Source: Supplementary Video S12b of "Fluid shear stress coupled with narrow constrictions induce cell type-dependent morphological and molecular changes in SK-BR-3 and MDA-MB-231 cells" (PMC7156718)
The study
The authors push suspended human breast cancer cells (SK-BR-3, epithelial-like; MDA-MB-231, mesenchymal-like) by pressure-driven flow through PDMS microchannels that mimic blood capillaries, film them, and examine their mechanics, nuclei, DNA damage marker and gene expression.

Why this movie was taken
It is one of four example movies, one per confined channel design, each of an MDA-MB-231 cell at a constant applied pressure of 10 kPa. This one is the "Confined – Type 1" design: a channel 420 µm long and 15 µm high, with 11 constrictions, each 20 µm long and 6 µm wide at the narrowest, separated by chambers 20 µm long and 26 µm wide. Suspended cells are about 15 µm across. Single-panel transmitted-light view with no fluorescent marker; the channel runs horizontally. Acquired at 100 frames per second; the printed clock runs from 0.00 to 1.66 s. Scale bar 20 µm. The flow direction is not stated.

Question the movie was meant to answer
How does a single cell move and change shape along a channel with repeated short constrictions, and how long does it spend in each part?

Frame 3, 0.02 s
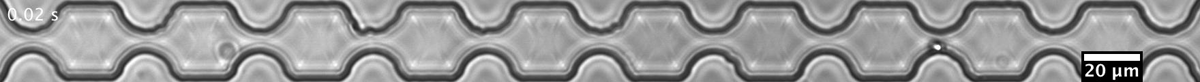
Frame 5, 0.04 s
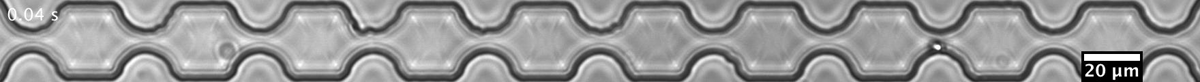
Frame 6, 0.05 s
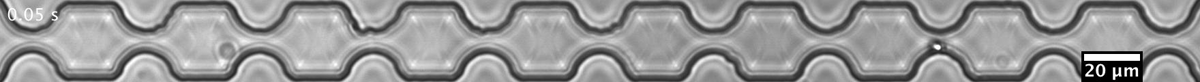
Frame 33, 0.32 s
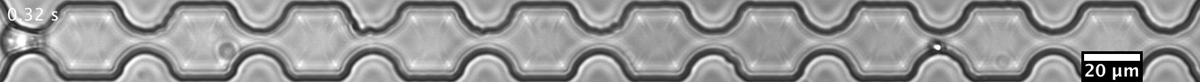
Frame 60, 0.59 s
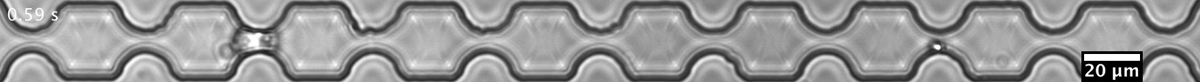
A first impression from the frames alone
One long first squeeze, then an abrupt drop in throat time despite almost no rest between throats. Seen in frames: the cell wedges into the first throat within about 10 ms, creeps more and more slowly, speeds up and shoots out by about 0.44 s, so it is held for about 0.17 s. It looks round in the first chamber, yet clears the second throat in about 0.05 s after only a few tens of milliseconds. The drop comes in one step rather than gradually. Inference: the outline recovers faster than the internal mechanics, so the cortex or the nuclear packing may yield once and still be softened when the next throat arrives. Alternatives are a different approach speed or pressure history at the channel mouth, friction that is higher on first contact, or a chance orientation of the nucleus. My earlier summary noted a longest stall at the first throat in the paper's other confined designs too, which makes pure chance less likely but does not remove the entrance explanation.

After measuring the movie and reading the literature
First squeeze is slow, later squeezes are fast
A breast cancer cell pushed through a row of matching narrow gaps takes about four times longer in the first gap than in a typical later one, an effect the source paper already measures in many cells and attributes to the cell remembering its first deformation.

No movie here can test the proposed cause: there are no beads, reversed flow, drugs or nuclear label. What can be tested is timing and shape, and the observation holds. In S12b, one MDA-MB-231 cell spends 177 ms in throat 1 and 48 ms in throat 2; the nine unobstructed later throats average 46 ms. The front creeps, slows and then shoots out. A front-only measure that avoids the image edge gives 14.7 frames in throat 1 and 2.8 in throat 2. Only about 24 ms separates the two. Gaps are equal where measurable, and no frames are duplicated.

Three results qualify it. Throat 9, which holds a stationary particle, keeps the cell 130 ms. Dwell continues to fall after the big step. My earlier aspect-ratio evidence in throat 1 was clipped by the image edge and is withdrawn.

The first-throat excess appears in 4 of 4 constricted movies, one cell each. S12c: at least 138 frames, then 7.0 falling to 4.8. S12d: at least 897, then about 30, 56 and 6, so throat 3 is slower than throat 2. S11, an SK-BR-3 cell: about 37.9 s, then all the remaining throats in about 1 s. The straight channel S12a shows near-constant speed in two passages, with no arrest.

Transient mechanical memory explains this best: a slow first viscoelastic deformation that tens of milliseconds cannot reset. In S11 the cell is visibly still elongated between throats. In S12b it looks near round but blurred, so a hidden softened state is inferred. Yielding of cortex or nucleus is untested. Arrival speed at throat 1 was ordinary, which weakens but does not remove an entrance or pressure-history effect. First-contact friction remains possible.

The paper already says that arrest in the first constriction limits transit, that the rest are crossed smoothly, and that cells keep a memory of deformation; Figure 2 plots it. The example movie is unlike its population: total passage of about 1.07 s exceeds the plotted maximum for this cell and channel, and the first throat takes about 17% of it, not 40%. The nearest outside test, in HL60 cells given time to recover, found no faster second entry.

What remains is throat-by-throat timing and a post hoc link between shorter rest and faster next passage (9 pairs, one cell). This is a correct rediscovery, scored low.

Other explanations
Entrance, approach or pressure history, about 20%. For: throat 1 always follows the wide inlet; upstream is out of view in S12b; no pressure record; dwell goes on falling along the channel, which a drifting flow could also give. Against: in S12b the front crosses throat 1's centre at 23 px per frame, inside the 15-35 of the other throats, before slowing (one interval, one cell); S11 shows the inlet and the cell then sits in the throat for about 37.9 s. 
First-contact friction or adhesion, about 10%. Not excluded. Against: later throats are also fresh wall; no direct measure. 
Chance nuclear orientation or local defect, about 5%. Against: 4 of 4 constricted movies; no debris seen in throat 1. For: a particle at throat 9 does make a long stall. 
Frame duplication, drift or segmentation artefact in S12b: under 1%.

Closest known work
PMC7156718 (source, opened): same phenomenon, device and essentially the same memory reading, in many cells; differs by averaging all throats after the first. Nothing is left as new in the finding itself; only the per-throat numbers are additional. 
PMC4778142 (opened): HL60 cells, two constrictions separated by a serpentine; after complete recovery the first transit does not affect second entry. Same test, other cell, long rest, opposite outcome. 
PMC10786721 (opened): MDA-MB-231 entry and gradual lengthening in wider constrictions; no serial comparison in the passages read. 
PMC10366299 (search abstract only): model of a cell with stiff nucleus in one constriction. 
Serial-constriction studies remembered from elsewhere were not found in the searches.

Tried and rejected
Unregistered segmentation failed during vibration, about frames 88-107. Automated occupancy in S12c and S12d was swamped by flicker and drift; S12c was redone from edges, S12d read by eye every second frame. S11 was decoded every seventh frame, so its later throats are coarse. Aspect-ratio rise in throat 1 was dropped because of edge clipping and replaced by a front-only measure. 'Softening abolishes later stalls' is rejected by throat 9 and by S12d throat 3. S12d's printed clock runs at 12 frames per second (82.5 s over 991 frames) against a stated 100, so only frame ratios are used there.

